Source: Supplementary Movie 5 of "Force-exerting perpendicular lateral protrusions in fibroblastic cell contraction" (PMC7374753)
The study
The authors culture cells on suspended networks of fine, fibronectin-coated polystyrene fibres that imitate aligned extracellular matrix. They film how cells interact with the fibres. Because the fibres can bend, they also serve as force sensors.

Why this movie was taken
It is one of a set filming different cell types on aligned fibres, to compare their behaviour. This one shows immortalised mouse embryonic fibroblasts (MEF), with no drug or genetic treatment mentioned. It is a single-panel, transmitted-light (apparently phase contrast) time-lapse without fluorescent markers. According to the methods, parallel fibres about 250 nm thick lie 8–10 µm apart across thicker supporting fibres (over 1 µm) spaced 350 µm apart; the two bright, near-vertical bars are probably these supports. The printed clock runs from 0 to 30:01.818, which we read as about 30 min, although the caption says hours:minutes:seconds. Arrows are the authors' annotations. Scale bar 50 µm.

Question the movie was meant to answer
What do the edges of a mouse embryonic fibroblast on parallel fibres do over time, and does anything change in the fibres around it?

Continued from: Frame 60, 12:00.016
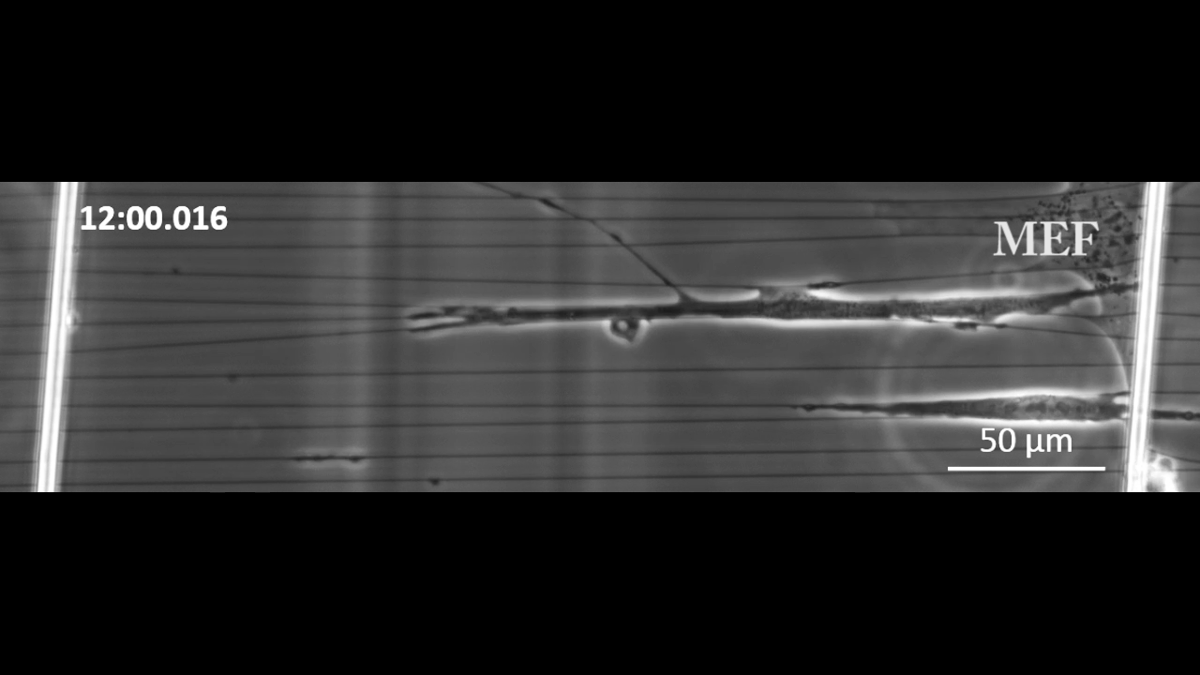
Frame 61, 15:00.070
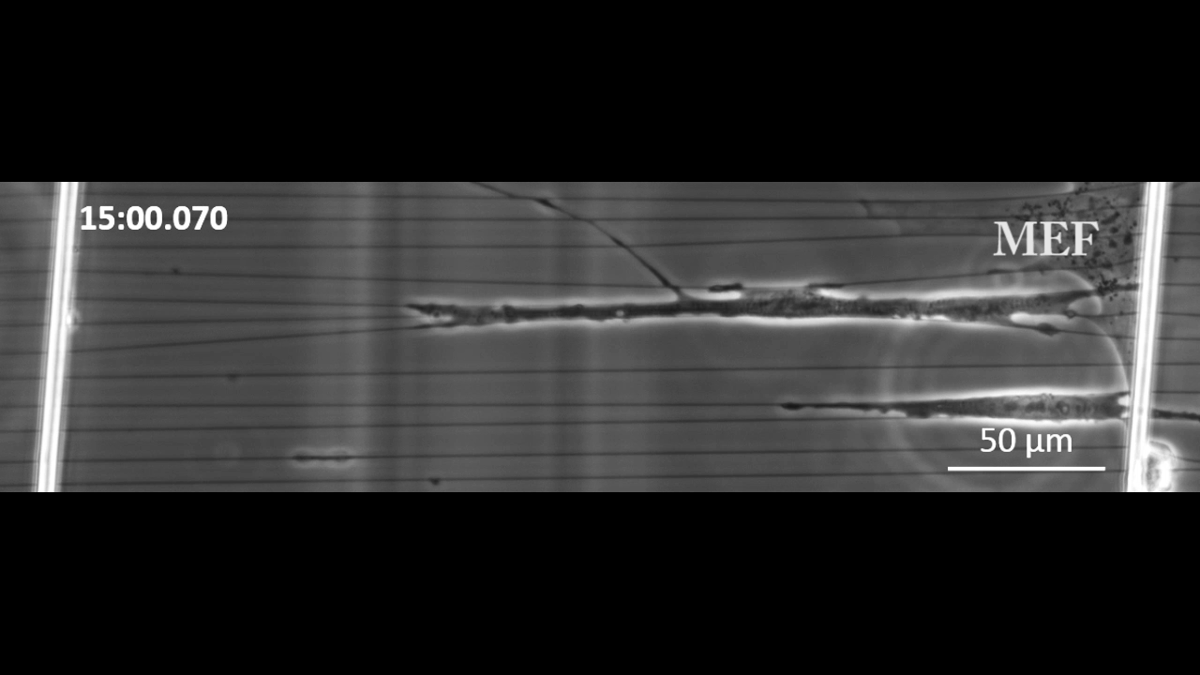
The upper fibroblast has turned the small patch on its second flank into a broad attachment. Thin cytoplasm now joins the body to that fibre, and a pointed swelling leads roughly 20 µm nearer the closer support than the patch did, with a smaller knob on the middle fibre. Actin-driven spreading on fibronectin, followed by cytoplasmic inflow, probably built it. The held fibre has edged about 0.3 µm further inward at both ends of the cell, so attachment and pull are growing together, though each step is small.

On the first flank, a distinct dark thickening about 11 µm long again lies along the fibre toward the oblique strand, and the web has widened that way, so spreading is two-directional. The fibre has come another 0.5 µm or so closer on that side. At the far end the outer prong beside the strand's flank has grown back as a broad tip, while the prong on the slanting fibre has thinned. The second cell's tip has crept forward about 5 µm.

The refractile body has vanished from the flank, and a small bright, vacuole-like spot now sits inside the cell at the same place. A bleb that retracted, a fragment taken up or one that came loose all remain possible.

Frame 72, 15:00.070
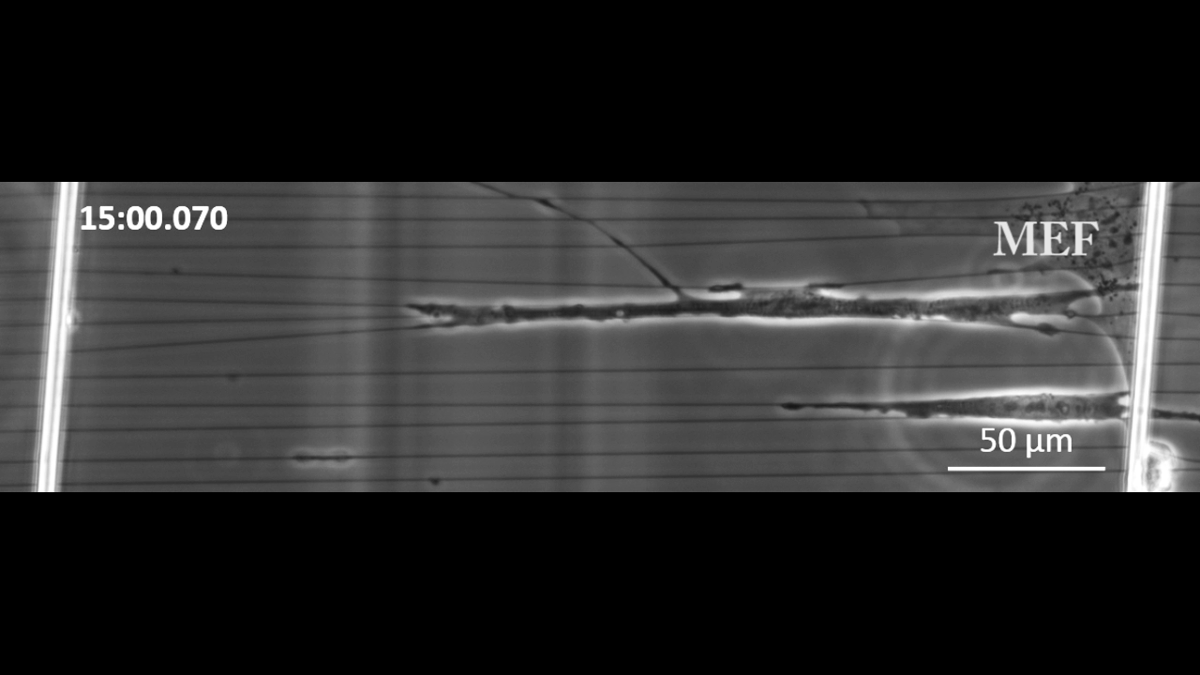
Neither fibroblast has visibly moved and the clock is unchanged, so this is the same time point held on screen. It says nothing about whether attachment or pulling is steady.

The held view strengthens the case that the upper fibroblast is contracting inward from both sides. Near the closer support, its end engages three fibres: the outer two converge on the cell by roughly 3–4 µm each, while the middle one stays nearly level. Beyond that support, where this cell does not reach, the same fibres appear parallel, about 8–9 µm apart, and a cell-free fibre beside the cell is level. The outer fibre on the second flank has also moved: about 30 µm from the support it now lies some 1.2 µm further inward than at the opening, by a gradual drift. Uneven spinning could not do that, so actomyosin pulling through adhesions probably draws these fibres together.

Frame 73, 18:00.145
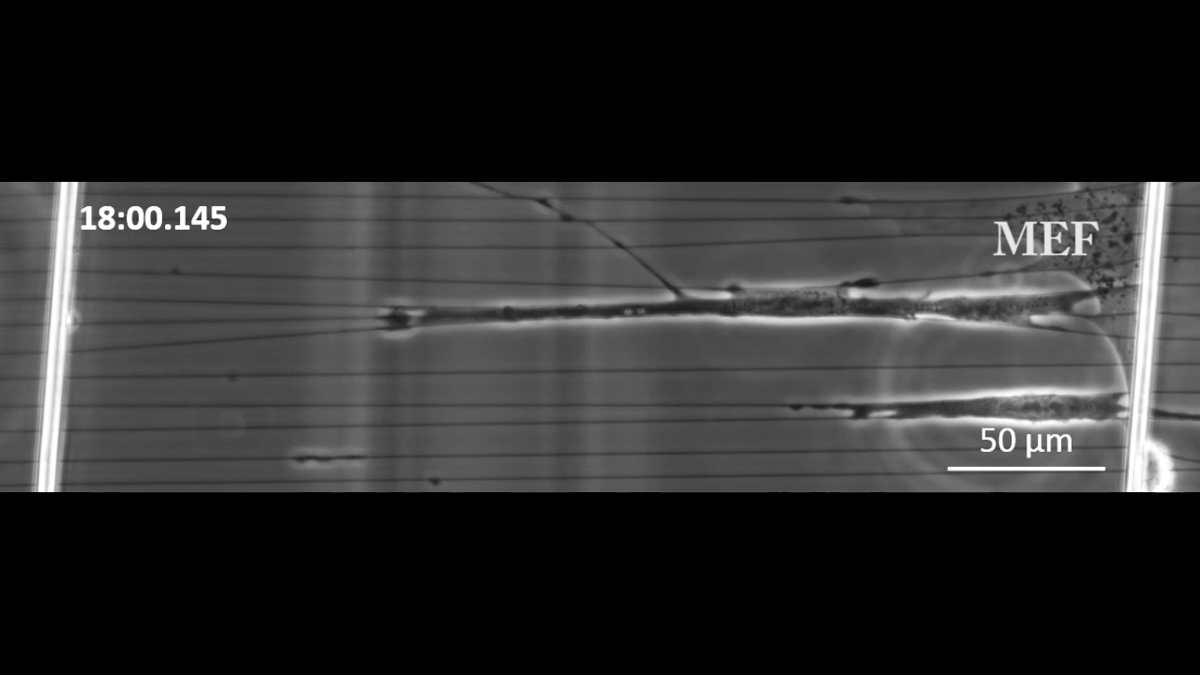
The upper fibroblast is now advancing at its far end and along its side attachments while filling in the gaps behind them. Its far end has moved about 8–9 µm outward and become a blunt, dark tip centred on the middle fibre and touching the fibres on either side. Actin assembly probably drives this, with new fibronectin adhesions holding the tip. The slanting fibre, about 80 µm from the far support, has moved another 0.3 µm inward, nearly 1 µm since the opening, so pull at this end is rising slowly as the cell advances.

Near the closer support, the edge of cytoplasm between body and outer fibre has moved about 6 µm forward, and that fibre has steepened by about 0.5 µm. The pointed swelling and the knob have flattened away, probably because their material merged into the advancing edge or spread along the fibres.

On the first flank, the leading tip has become a compact knot roughly 10–12 µm further along its fibre, while the opposite thickening has shrunk to a small knob. Spreading there is again biased toward the closer support.

The second cell's leading process has thinned into beads, with a thicker prong behind it, suggesting partial retraction and redistribution of cytoplasm.

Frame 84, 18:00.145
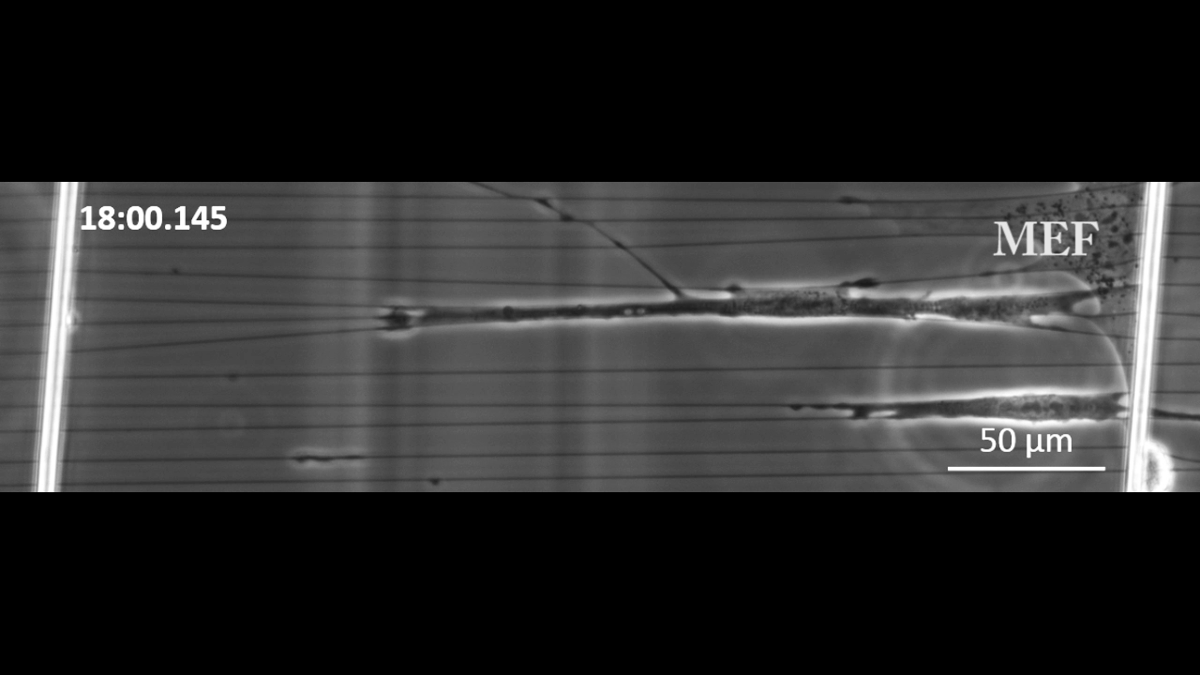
Neither fibroblast has visibly moved and the clock is unchanged, so this is the same time point held on screen. It does not show that the newly advanced far tip or its pulling is stable.

The held view shows that the upper fibroblast's far end gathers three fibres. Across roughly 60 µm ahead of the tip, this trio narrows from about 12 to 7 µm, with the outer two converging and the middle one staying almost level. The fibre on the oblique strand's side carried one of the cell's prongs earlier, so it is probably bound rather than merely passing by. At a fixed position ahead of the tip the trio is about 1.3 µm narrower than at the opening, while neighbouring cell-free fibres have not moved. Actomyosin contraction through adhesions on the outer fibres is therefore more likely than uneven spacing, matching the pattern at the cell's other end.

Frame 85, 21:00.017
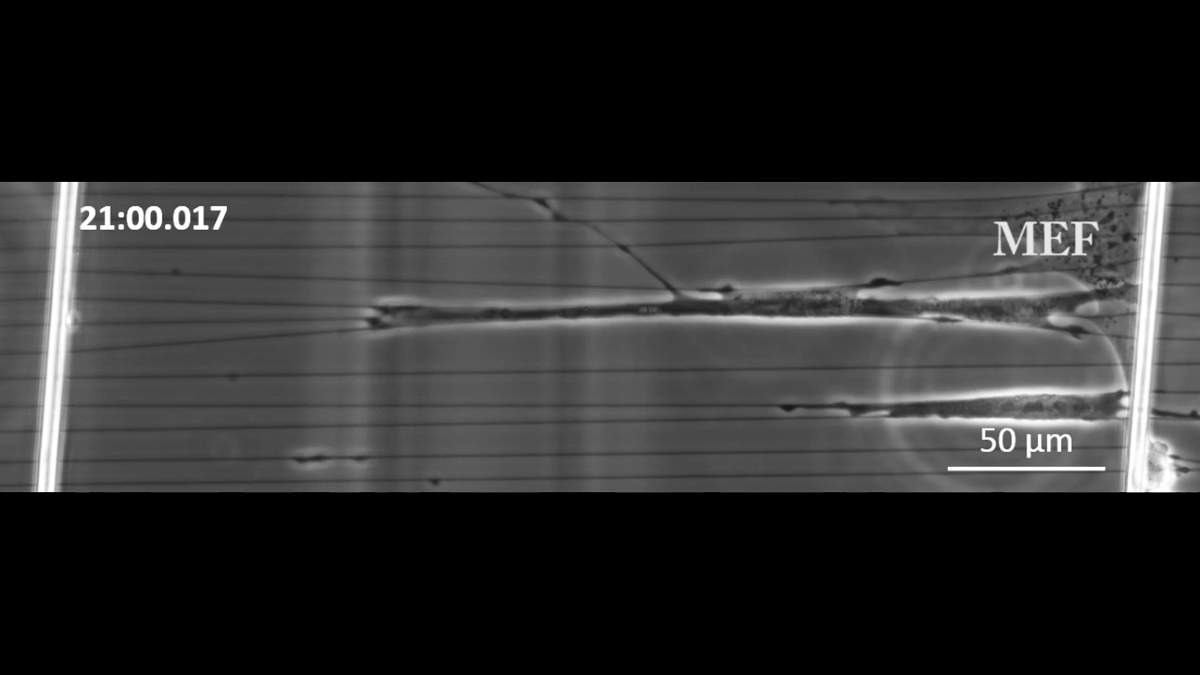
The upper fibroblast is pushing its attached edges further along the fibres while its pull still creeps up. Near the closer support, the cytoplasmic edge between the body and the outer fibre has moved about 5 µm forward. Ahead of it, a thick swelling has reformed on that fibre, some 6 µm beyond the earlier one, with a small flap jutting off its outer side. Actin assembly and cytoplasmic inflow probably built it. The flap may be membrane wrapping around the fibre, since fin-like protrusions that coil around suspended fibres are reported for fibroblasts (PMC10497540), or an unattached ruffle. That fibre has come about 0.3 µm further inward, and the first flank's fibre about 0.4–0.5 µm.

On the first flank, the knot has advanced 6–7 µm, while the opposite knob has edged about 3 µm toward the oblique strand, so spreading is again two-directional. The far tip gained 4–5 µm and has divided into prongs again, so its blunt form was temporary.

The second cell's beads have condensed into one leading knob and its prong has thickened, weakening the case for sustained retraction. Beyond the support, a rounded cell has become irregular, probably beginning to spread.

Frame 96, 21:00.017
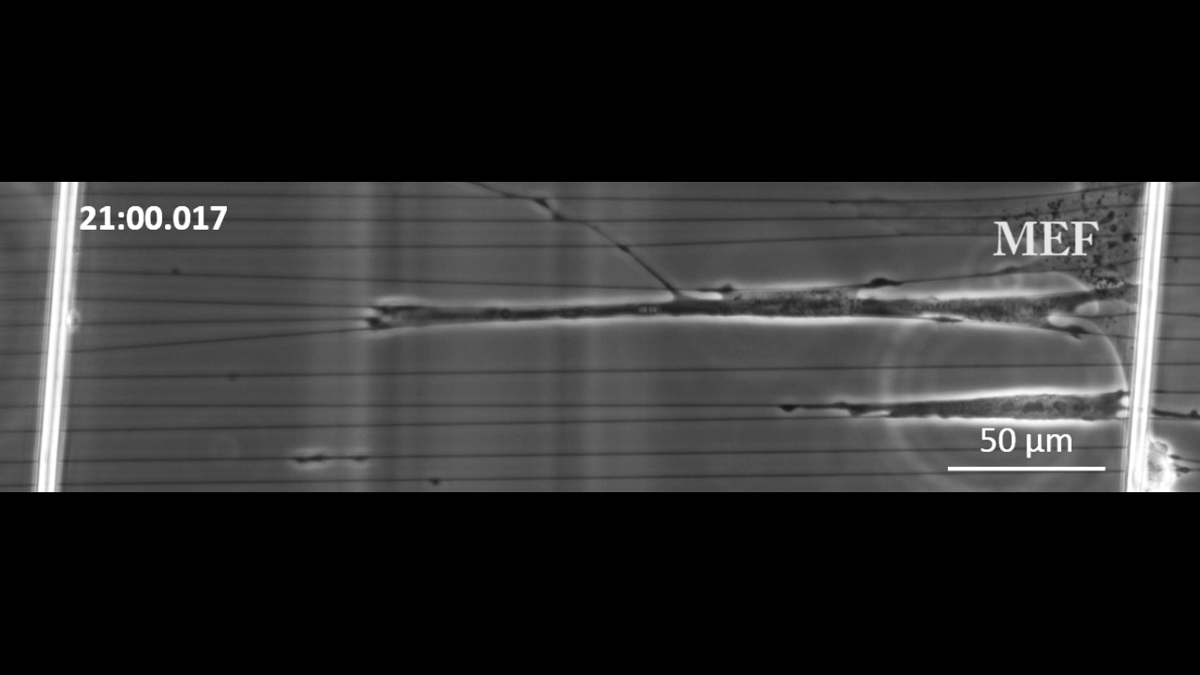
Neither fibroblast has visibly moved and the clock is unchanged, so this is the same time point held on screen; it does not show that the swelling, flap or knots have stabilised.

The held view suggests that the second fibroblast gathers fibres too. Beside the upper cell's mid-body, the two fibres that lead into the second cell lie only about 5 µm apart and close to about 4 µm as they approach its tip, whereas at the far support they are about 8 µm apart. The fibres that no cell holds stay straight and parallel. Closeness to the point of convergence is therefore a sign of pulling here, not merely of uneven spinning.

On the upper cell's second flank, the edge between the far fork and the attachment near the closer support forms one smooth, shallow inward curve without visible protrusions. Tension between the anchored regions, probably from actomyosin, would produce such an edge. Because a fibre was visible along this flank at earlier time points, the curve at least partly follows that bent fibre rather than free cortex alone.

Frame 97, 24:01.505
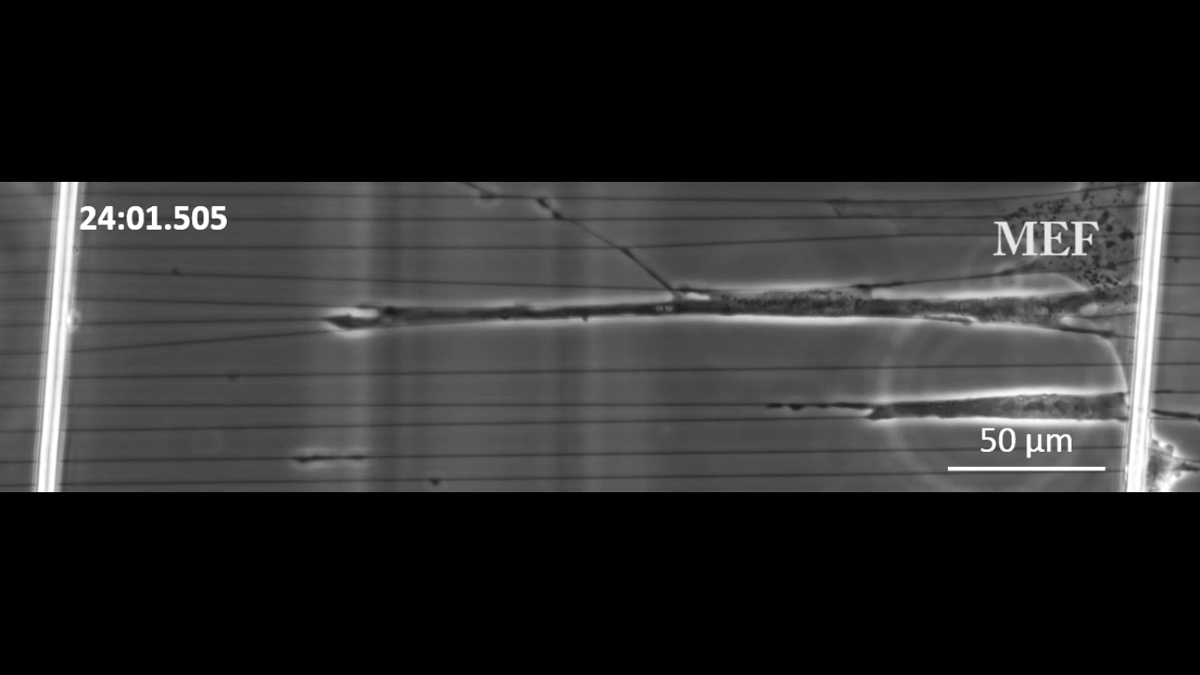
The upper fibroblast is lengthening again. Its far tip has advanced about 14 µm, the largest step there so far, as a single pointed prong on the middle fibre, while on the neighbouring fibre the cell now ends well behind it. Actin assembly probably drove this prong forward along one fibre. The slanting fibre has shifted only about 0.1 µm, so there is no clear rise in pull at this end.

Near the closer support, the swelling has become a slender process reaching about 7 µm further along its fibre, and the cytoplasmic edge behind it has followed by about 4 µm. The outward flap is gone, so it was transient, more like a ruffle than a stable wrap. On the first flank, both knots have flattened as the body widened between them, suggesting cytoplasm filled in behind the pioneering membrane.

The second cell's thick prong has withdrawn about 8–10 µm, leaving a beaded strand, while cytoplasm fills the gaps between fibres at its support end. It is probably redistributing material that way, so the prong's thickening three minutes ago was temporary.

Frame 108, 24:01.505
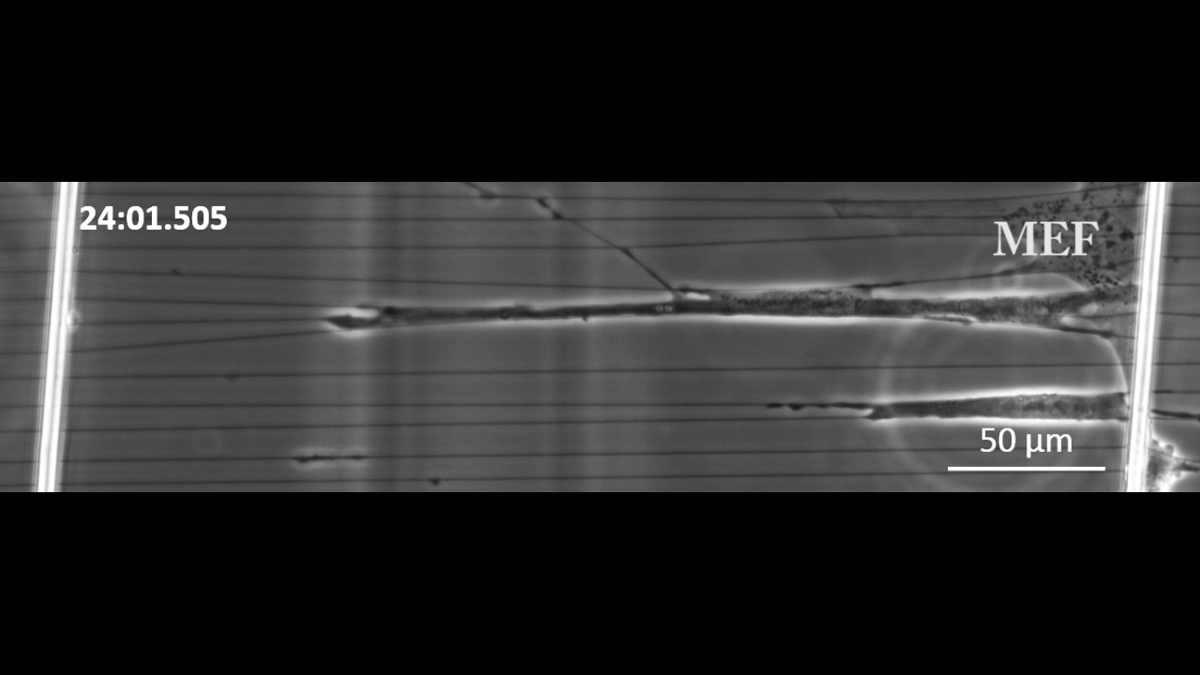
Neither fibroblast has visibly moved and the clock is unchanged, so this is the same time point held on screen; it does not show that the far tip has stopped or that its adhesions have matured.

The held view shows that the upper fibroblast also pulls at mid-body, not only at its ends. On the oblique strand's side, one fibre runs clear of the slender far process, yet slopes toward the cell as it nears the strand's base, by about 1.7 µm over 60 µm. Near that base it lies about 1.7 µm closer to the cell than at the opening, and the next fibre out, which the strand crosses, has also come in by about 2 µm, whereas a cell-free fibre on the other flank has not moved. Original misalignment therefore cannot explain it. The pull probably comes from adhesions at the strand's base and the first lateral protrusion, with actomyosin supplying the force; the frames do not separate their shares.

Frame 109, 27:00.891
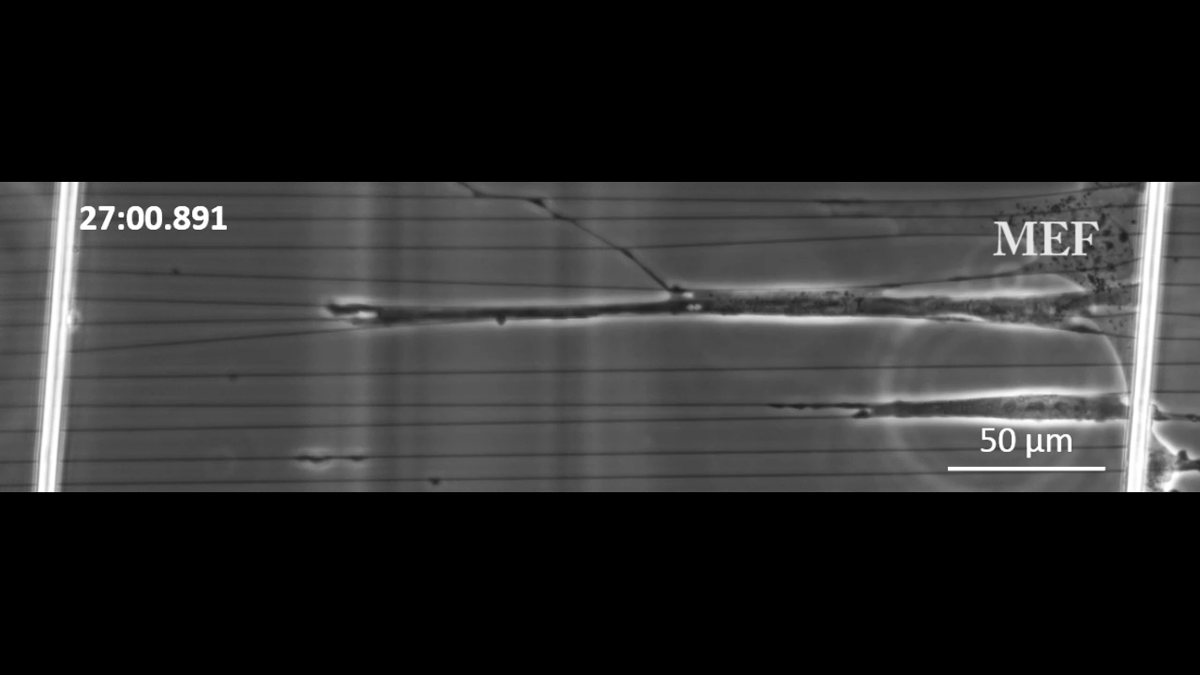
The upper fibroblast is consolidating cytoplasm behind edges that it extends only briefly. On the outer fibre near the closer support, the slender process has shortened into a compact swelling: its tip drew back about 3–4 µm while the cytoplasmic edge behind it advanced by a similar amount. Membrane and adhesions at the tip probably gave way as the following web filled in. The fibre has nevertheless come about 0.4 µm further inward, as has the first flank's fibre, so pull is not lost.

At the far end, the cell has switched fibres. A prong has run at least 10 µm out along the strand-side fibre, almost as far as the earlier tip, while the prong on the middle fibre has withdrawn roughly 8–10 µm, suggesting that it was weakly attached. The slanting fibre keeps its position, so adhesions further back probably carry the load. Inside the slender process, a pair of bright, vacuole-like spots has moved about 10 µm toward the thicker body.

The second cell's thick prong has regained about 4–6 µm, while its cytoplasm near the support has partly left one fibre. Beyond the support, its process has gained a triangular base, and the neighbouring cell's lumpy edge has become a smooth concave arc, consistent with spreading under cortical tension.

